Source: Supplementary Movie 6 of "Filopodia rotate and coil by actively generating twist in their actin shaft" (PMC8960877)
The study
The authors film filopodia, thin actin-rich protrusions of the cell surface, on several mammalian cell types, on glass or in collagen I gels. They combine confocal imaging, optical tweezers, myosin silencing and physical modelling to study how filopodia and the actin inside them behave.

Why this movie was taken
It adds a differentiated cell type, Hepa 1-6 mouse hepatocytes, and serves as a control for labelling. Actin is stained with SiR-actin, a membrane-permeable dye that binds F-actin in living cells, instead of a transfected Lifeact marker. Cells were incubated with SiR-actin and verapamil for 5 h. Single panel; brighter signal means more labelled F-actin. Total time is stated as 71.5 min; no clock is visible in the two frames checked. The movie was identified by file order. The caption describes red signal, a white arrow and a 10 µm scale bar, but those frames are green with no arrow or bar visible, so the identification is not certain.

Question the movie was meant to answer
How do the filopodia of these cells behave over time when actin is labelled with a dye?

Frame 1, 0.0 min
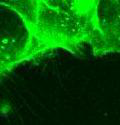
These appear to be Hepa 1-6 mouse hepatoma cells at the free margin of a cluster, though the movie's identification is not certain. SiR-actin reports F-actin here. Filopodia are membrane tubes filled with bundled actin filaments: in other cells, filaments grow at the tip while the bundle flows back toward the cortex, where myosin can pull on it, so the balance decides whether the filopodium extends, shortens or bends. The movie asks whether these behaviours also occur in a differentiated cell without transfected Lifeact. One caution is that SiR-actin derives from jasplakinolide: it slowed migration in another cell line, and with verapamil it aggregated inside cells and caused blebbing [PMC12684325].

At the start, the cells hold most of their F-actin in the cortex, with dense bands along their contacts and a bright rim along the free edge. That rim curves inward between anchored-looking corners, which suggests a contractile actin cable under tension, although myosin is not labelled. Two neighbours leave a notch in the margin, crossed by a faint fringe, perhaps a thin lamella or short protrusions. Very faint, straight fibres reach into the cell-free space; they could be filopodia or retraction fibres left by an earlier edge, and only their movement can separate these. A compact, F-actin-rich round body lies beside the left-hand fibres, perhaps a cell fragment. The bright intracellular puncta may be actin-coated vesicles, dye in endosomes or dye aggregates.

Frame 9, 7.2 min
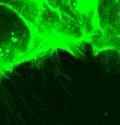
The cells are remodelling protrusions along the free margin while the contractile-looking rim stays almost in place. The right-hand cell makes the largest change: from about 4.5 min it sends a thin, F-actin-poor sheet out below its concave rim, and the sheet's outer edge is still moving away from the cell at 7.2 min. This looks like a lamella, probably driven by branched actin assembly that is not labelled here, although a veil settling into the focal plane would look similar.

From about 2.7 min, a fibre below the apex of the inward curve becomes distinct, then holds a sharp sideways bend through 7.2 min. Its changing shape favours a filopodium over a passive retraction fibre. The bend could come from buckling or twisting of its actin core, or from an attached tip; a faint thread running on outward from the bend at 6.3-7.2 min means that a second, crossing fibre is also possible. The straighter, longer fibres beside the left-hand cell largely keep their course, so they may be tethered and under tension.

In the notch, the fringe now resolves into parallel bundles, making short protrusions or ribs within a thin lamella more likely than a plain sheet. F-actin signal also fills the darker triangle beside the left-hand cell, which suggests cortical assembly, though a small focus change could contribute. Within that cell, puncta shift and regroup, consistent with mobile vesicles.

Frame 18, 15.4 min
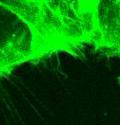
The right-hand cell is drawing its thin sheet back toward the rim and condensing it. The outer edge, furthest out at about 7-8 min, retreats until about 13 min and gives up roughly half of its reach, while F-actin signal in the part next to the rim rises. By 14.5-15.4 min what remains is a brighter, narrower band with faint ribs and a short spike at its front, and the rim itself is broader and less sharp. A lamella whose assembly has slowed while its actin bundles near the base would behave like this; folding back as a ruffle is also possible. A focus shift is less likely, because the change is gradual and confined to this cell.

The bent fibre below the central apex now reads as one thread from cortex to bright end, so it is probably a single bent filopodium. Its end seems to curl by 15.4 min, so its tip probably is not held taut. Twisting or compressive buckling of the core would both fit. A second, fainter thread does exist, however: at 13.6-14.5 min it leaves from beside the bend and runs straight outward. The fibres fanning from the left-hand corner stay straight, as expected of tethered, tensed ones; their clearer signal may be focus.

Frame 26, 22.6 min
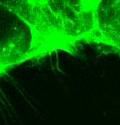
The central filopodium is straightening and pulling in its slack. Its bend opens by 18-20 min, and at 22.6 min one rounded bend joins a straight shaft to a shorter distal segment. Its visible length falls by about a fifth between 15.4 and 22.6 min and the bend comes to lie nearer the cell, which fits retrograde flow taking up the actin core, although release of twist or a tip leaving focus could contribute. A faint straight thread seen at 16.3-18.1 and 21.7 min starts beside the bend rather than at the bright end, so it probably belongs to another filopodium. Beside the shaft, a second, slightly curved protrusion comes and goes from about 18 min and is clear by 22.6 min, through new growth or movement into focus.

The two foremost fibres at the left-hand corner stay straight but slide together, and near their roots they have become one line by 22.6 min. Filopodial bundles in fibroblasts drift sideways and fuse [PMC7296148], so these are probably not fixed retraction fibres at their cell end.

By 18.1 min the right-hand cell shows its concave rim sharply again, with the narrowed sheet still beneath it, so cable and lamella coexist; bright ridges on the sheet suggest ruffling. The corner between the cells flattens and the notch's bundles blur into haze, though the abrupt change after 16.3 min may partly be focus.

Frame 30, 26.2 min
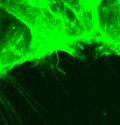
The central filopodium bends again without shortening further. Its shaft is smooth at 24.4 min and takes a shallow S by 26.2 min, while its base and bright end move little. Bending between two nearly fixed ends fits compression or twisting of the actin core against a resisting tip, and the pulling-in seen earlier has paused. Which force acts cannot be read from shape alone.

The neighbouring protrusion seems to continue outward as a long, faint, nearly straight thread passing the bent filopodium. Its far end lies where the faint thread ended at 16-18 min, so the neighbour is probably a long filopodium held near its tip, and the bright end of the central filopodium is likely its own tip.

At the left-hand corner the two foremost fibres, already one line near the cell, now also lie closer together farther out, so they are joining progressively from root to tip.

From about 25.3 min the right-hand cell's thin sheet carries brighter, short curved ridges, consistent with ruffling, a small curved protrusion shows along the left-hand margin, and actin streaks sharpen inside the left-hand cell. These near-simultaneous changes in separate places suggest that a focus shift contributes, so new assembly there is uncertain.

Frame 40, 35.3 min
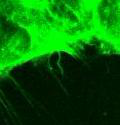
The central filopodium is unfolding while its bend travels toward the cell. By 30.8 min its outer segment swings back under the base, and by 35.3 min only a gentle S remains, with the bend about a fifth closer to the root than at 26.2 min. Its visible length hardly changes, so the shaft beyond the bend has grown longer. Rootward flow of a bent core, balanced by assembly at the tip, would do this; a kink slipping along a stationary core, or out-of-plane bending, would look similar.

Its neighbour is now one continuous protrusion. From about 28 min its proximal shaft bows outward between the rim and a bright bead, while beyond the bead it stays straight and its visible end hardly moves. The bead could be an adhesion, a kink or dense actin; an adhesion there, or one at the tip, would let one part slacken while the other stays taut.

The two converging corner fibres have joined along most of their length by about 30 min and remain one brighter line, consistent with bundles zipping together. Elsewhere bundle fusion starts at the tips [PMC7296148]; here it starts near the roots.

The left-hand cell loses its small curved protrusion by about 31-33 min, consistent with cable tension and local resorption. From about 31 min a faint actin arc begins to span the mouth of the notch toward the right-hand cell.

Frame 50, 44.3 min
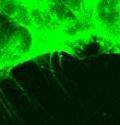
The central filopodium is now shortening while its bend runs into the cell. F-actin brightens at the bend from 36.2 min, in mid-shaft, and by 38.9 min it has become a knot about twice as bright as before. After 39.8 min the knot moves quickly toward the root and lies just outside the cortex from 40.7 to 44.3 min, while the visible outer end draws inward and about a third of the length is lost. Retrograde flow carrying a twisted or buckled actin core rootward would explain both, with the knot probably overlapped or coiled F-actin, although tilting out of focus could also shorten the visible shaft. This is the clearest net retraction so far.

Its neighbour takes up slack: the bowed proximal shaft straightens by 44.3 min, while the turn in its shaft and the distal thread stay nearly in place, and the far end keeps the position it has held for many minutes. A hold near that tip is therefore likely. From about 40.7 min a fine beaded thread meets the turn from the left-hand cell's side, perhaps a crossing protrusion.

The actin arc across the mouth of the notch, faint at 35 min, brightens and sharpens from about 41.6 min. It links the corner of the central cell to the right-hand cell's sheet, and probably marks filaments bundling under tension between these two points.

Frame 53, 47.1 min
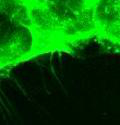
The central filopodium keeps retracting: the knot at its root merges with the cortex by 45.2-46.2 min, and by 47.1 min only a nearly straight stub with a faint, thin end remains, less than half the length of 35 min. With the knot disappearing at the base as the visible outer end comes in, rootward flow drawing in a coiled or folded actin core is now the better explanation, though part of the shaft may still lie out of focus.

Its neighbour does not follow. Its angular turn relaxes into a smooth curve from 45.3 min and becomes a faint streak, while the distal end stays put. This weakens the idea of an adhesion at the turn; the hold is more likely near the tip. The beaded crossing thread fades, and by 46.2 min a thin filopodium with a hooked end reaches outward beside it, perhaps the same one swung free, or another entering focus.

The actin arc across the notch stays sharp until 46.2 min and then fades strongly at 47.1 min. The whole field also loses about an eighth of its signal in that frame, and actin detail inside the cells changes, so this fading does not show disassembly.

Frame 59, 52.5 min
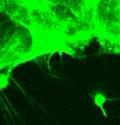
The neighbouring filopodium has probably lost its distal hold and gone slack. Its far end still lies where it has been for half an hour at 48.0 min, but by 48.9 min its bright part ends in a small hook at about half its former reach. By 51.6-52.5 min its shaft bows toward the left-hand cell and turns sharply sideways, with a faint thread continuing obliquely from the turn. The hold near its tip has therefore probably failed, letting retrograde pull or stored twist in the actin core bend it, though out-of-plane tilting would also shorten it. The hooked filopodium beside it is no longer separate; it may have swung across and supply part of the sideways segment.

The central filopodium remains a short stub with a thin, faint end of nearly constant reach, so its retraction has stalled, while the left-hand corner's fibres stay straight, as if still tethered. The actin arc across the notch is visible again at 48.9 and 52.5 min, so it was not dismantled when it faded.

Two compact, F-actin-rich bodies enter focus at about 50.7 min. The round one shifts along the margin within a minute, too mobile for an attached bleb; the other shows several spikes, then one dominant one. They are probably drifting cell fragments or small rounded cells. They appear after the neighbour slackened, so they are unlikely to have started that change.

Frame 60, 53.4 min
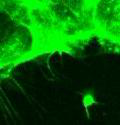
The spiked body moves as one unit while keeping its three spikes. It shifts by about its own diameter in under a minute, and its longest spike swings with it, tip included. Crawling at that speed would be unusual, so it is more likely a loose cell fragment or rounded cell carried by fluid, its actin spikes not firmly attached. The round body has left the left-hand corner, where the tethered fibres keep their course, so its passage did little to them.

The neighbouring filopodium now shows a longer curved shaft continuing outward past its former bright end. Tip growth could do this, but swinging back into the focal plane is equally plausible, which weakens any reading of steady retraction. The sideways segment now seems to join a separate faint thread from the margin, perhaps the earlier hooked filopodium, so two filopodia probably overlap here.

The central stub is fainter but its thin end reaches about as far as before, so neither growth nor further retraction can be claimed.

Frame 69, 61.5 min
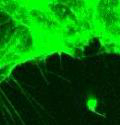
The neighbouring filopodium folds its bright shaft in toward the cell, while its outer part probably stays held. The shaft is still curved outward at 54.3 min, but by 57.0 min it is a short, kinked segment at the margin with a bright spot, which fades by about 61 min. This resembles the central filopodium's sequence and fits rootward flow of a buckled or twisted actin core, but a round body touches or overlies its outer part at 56.1 min, so a mechanical push could have contributed. A faint oblique thread leaves the end of this shaft and keeps its far end in one place to 61.5 min. It is therefore probably the neighbour's own distal part, attached again at a new point, in which case the filopodium has not fully retracted; a separate, crossing filopodium remains possible.

The central stub shows a clearer thin spike at 59.7 and 61.5 min, but this reaches no farther at 61.5 min than at 50-53 min, so renewed tip growth is not shown. Another straight protrusion becomes distinct beside the neighbour from about 57 min, perhaps the filopodium that was hooked before.

The spiked body barely moves while round bodies pass. Between 59.7 and 60.6 min it jumps by most of its diameter and its long spike swings by about 45 degrees, just after a small round body lay beside it. It is probably loosely tethered and was pulled or pushed round, not drifting freely.

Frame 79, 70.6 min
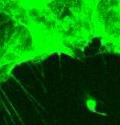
The cells keep bending and rearranging their filopodia to the end. Two straight protrusions beside the central stub give way, by 63.4-64.3 min, to one brighter, bowed shaft, with a forked base visible at 66.1 min. They may have touched and partly zipped together, or one bowed across the other. Its outer end creeps toward the cell throughout, a slow retraction of about a quarter of its length. By 68.8-70.6 min two separate straight threads are visible again, so any joining was brief, and buckling followed by release of the actin core fits as well.

The oblique thread persists until 67.9 min with its far end in place, as if still attached. It is gone at 68.8 min, when a long straight thread appears beside the shorter one. Little else changes at that step, so release and swinging of a filopodium is more likely than a focus shift, although two different filopodia could be involved.

The central spike flickers in brightness and, apart from moments near 62-63 and 68 min, keeps much the same reach, so no lasting regrowth is seen. The spiked body stays put while its spike swings back and forth over about 35 degrees, supporting loose tethering.

Overall, dye-labelled filopodia here bend, sweep sideways and retract, so these behaviours do not require transfected Lifeact, although SiR-actin may still alter their rates.

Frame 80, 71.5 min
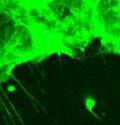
The cells' own filopodia change little in this last interval. The left-hand corner's fibres keep their straight courses, again as expected of tethered fibres under tension, even though a round F-actin-rich body has appeared beside them in under a minute. Its signal is brightest at its centre, with no separate actin rim to be seen, so it could be a small cell fragment or a rounded cell cut through its dense cortex, probably carried in by fluid or settling into focus.

The spiked body swings its long spike outward by some 20 degrees while barely moving itself. The spike stays straight and its tapered base turns with it, so a stiff actin bundle is probably pivoting with its root, its tip unattached.

The thin spike below the central apex is dimmer but still faintly traceable to its earlier reach, so one frame shows neither retraction nor growth. The two neighbouring threads remain separate, the shorter one slightly bowed.

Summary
These cells, probably Hepa 1-6 mouse hepatoma cells, hold a concave, F-actin-rich rim at their free margin, likely a contractile cable, while slender filopodia beyond it keep changing shape. In other cells, tip assembly and rootward actin flow set filopodial length, and twisting or compression can bend the core. Here the central filopodium held one bend that moved toward the cell from about 12 to 41 min, slowly at first and then fast. Its visible length fell by about a quarter by 22.6 min, stayed nearly steady to 37 min, then halved by 47.1 min as the bend brightened into a knot (36-39 min) and ran into the root. A thin, flickering stub remained without lasting regrowth. Its neighbour kept its far end in one place until 48.0 min, then went slack and folded its bright shaft in by 57 min, while an oblique thread from its end stayed fixed until 67.9 min. Fibres at the left-hand corner stayed straight, yet two of them slid together and merged from the root outward by about 30 min. The right-hand cell sent out a thin sheet at 4.5-8 min and drew it back to a narrow band from 8 to 22 min, and an actin arc later bridged the notch beside it.

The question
The movie answers partly. Dye-labelled filopodia bend, sweep and unbend within minutes, one clearly shortens (37-47 min), and a bend is carried toward the cell. These behaviours therefore do not require transfected Lifeact. Full retraction of the second filopodium and regrowth of the first are not shown. Axial rotation, which growth-cone filopodia perform together with retraction [PMC5736583], cannot be read from one focal plane; retrograde flow and myosin pull are inferred from shape. SiR-actin can stabilise filaments, and with verapamil it aggregated and caused blebbing in another cell line [PMC12684325]. There is no Lifeact comparison here, so rates cannot be judged. The uncertain match between movie and caption also limits the conclusion about liver cells.

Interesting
1. Straight corner fibres persist beside bending filopodia, but two of them zip together. Sideways drift and fusion are known for filopodial bundles [PMC7296148], so these may be tip-anchored filopodia with mobile roots rather than passive retraction fibres. I am confident of the merging, less of the identity. Cutting single fibres by laser and imaging adhesion proteins would test it: tensed fibres should recoil.

2. The central bend moved rootward at nearly constant length before it became a bright knot and the shaft shortened. Flow may be balanced by tip assembly at first and exceed it later, delivering a folded core faster than the cortex dismantles it. Confidence is high for the movement, low for coiling. Fast volumetric imaging with a membrane marker and actin speckles, with and without myosin inhibition, would test it.

3. The spiked body pivots with its spike while staying near one place from about 54 min, apart from one jump at about 60 min. It may be a tethered cell fragment or small rounded cell, turned by fluid or its own cortex. Pivoting is clear, identity is not. Nuclear and viability dyes, with controlled flow, would separate these.

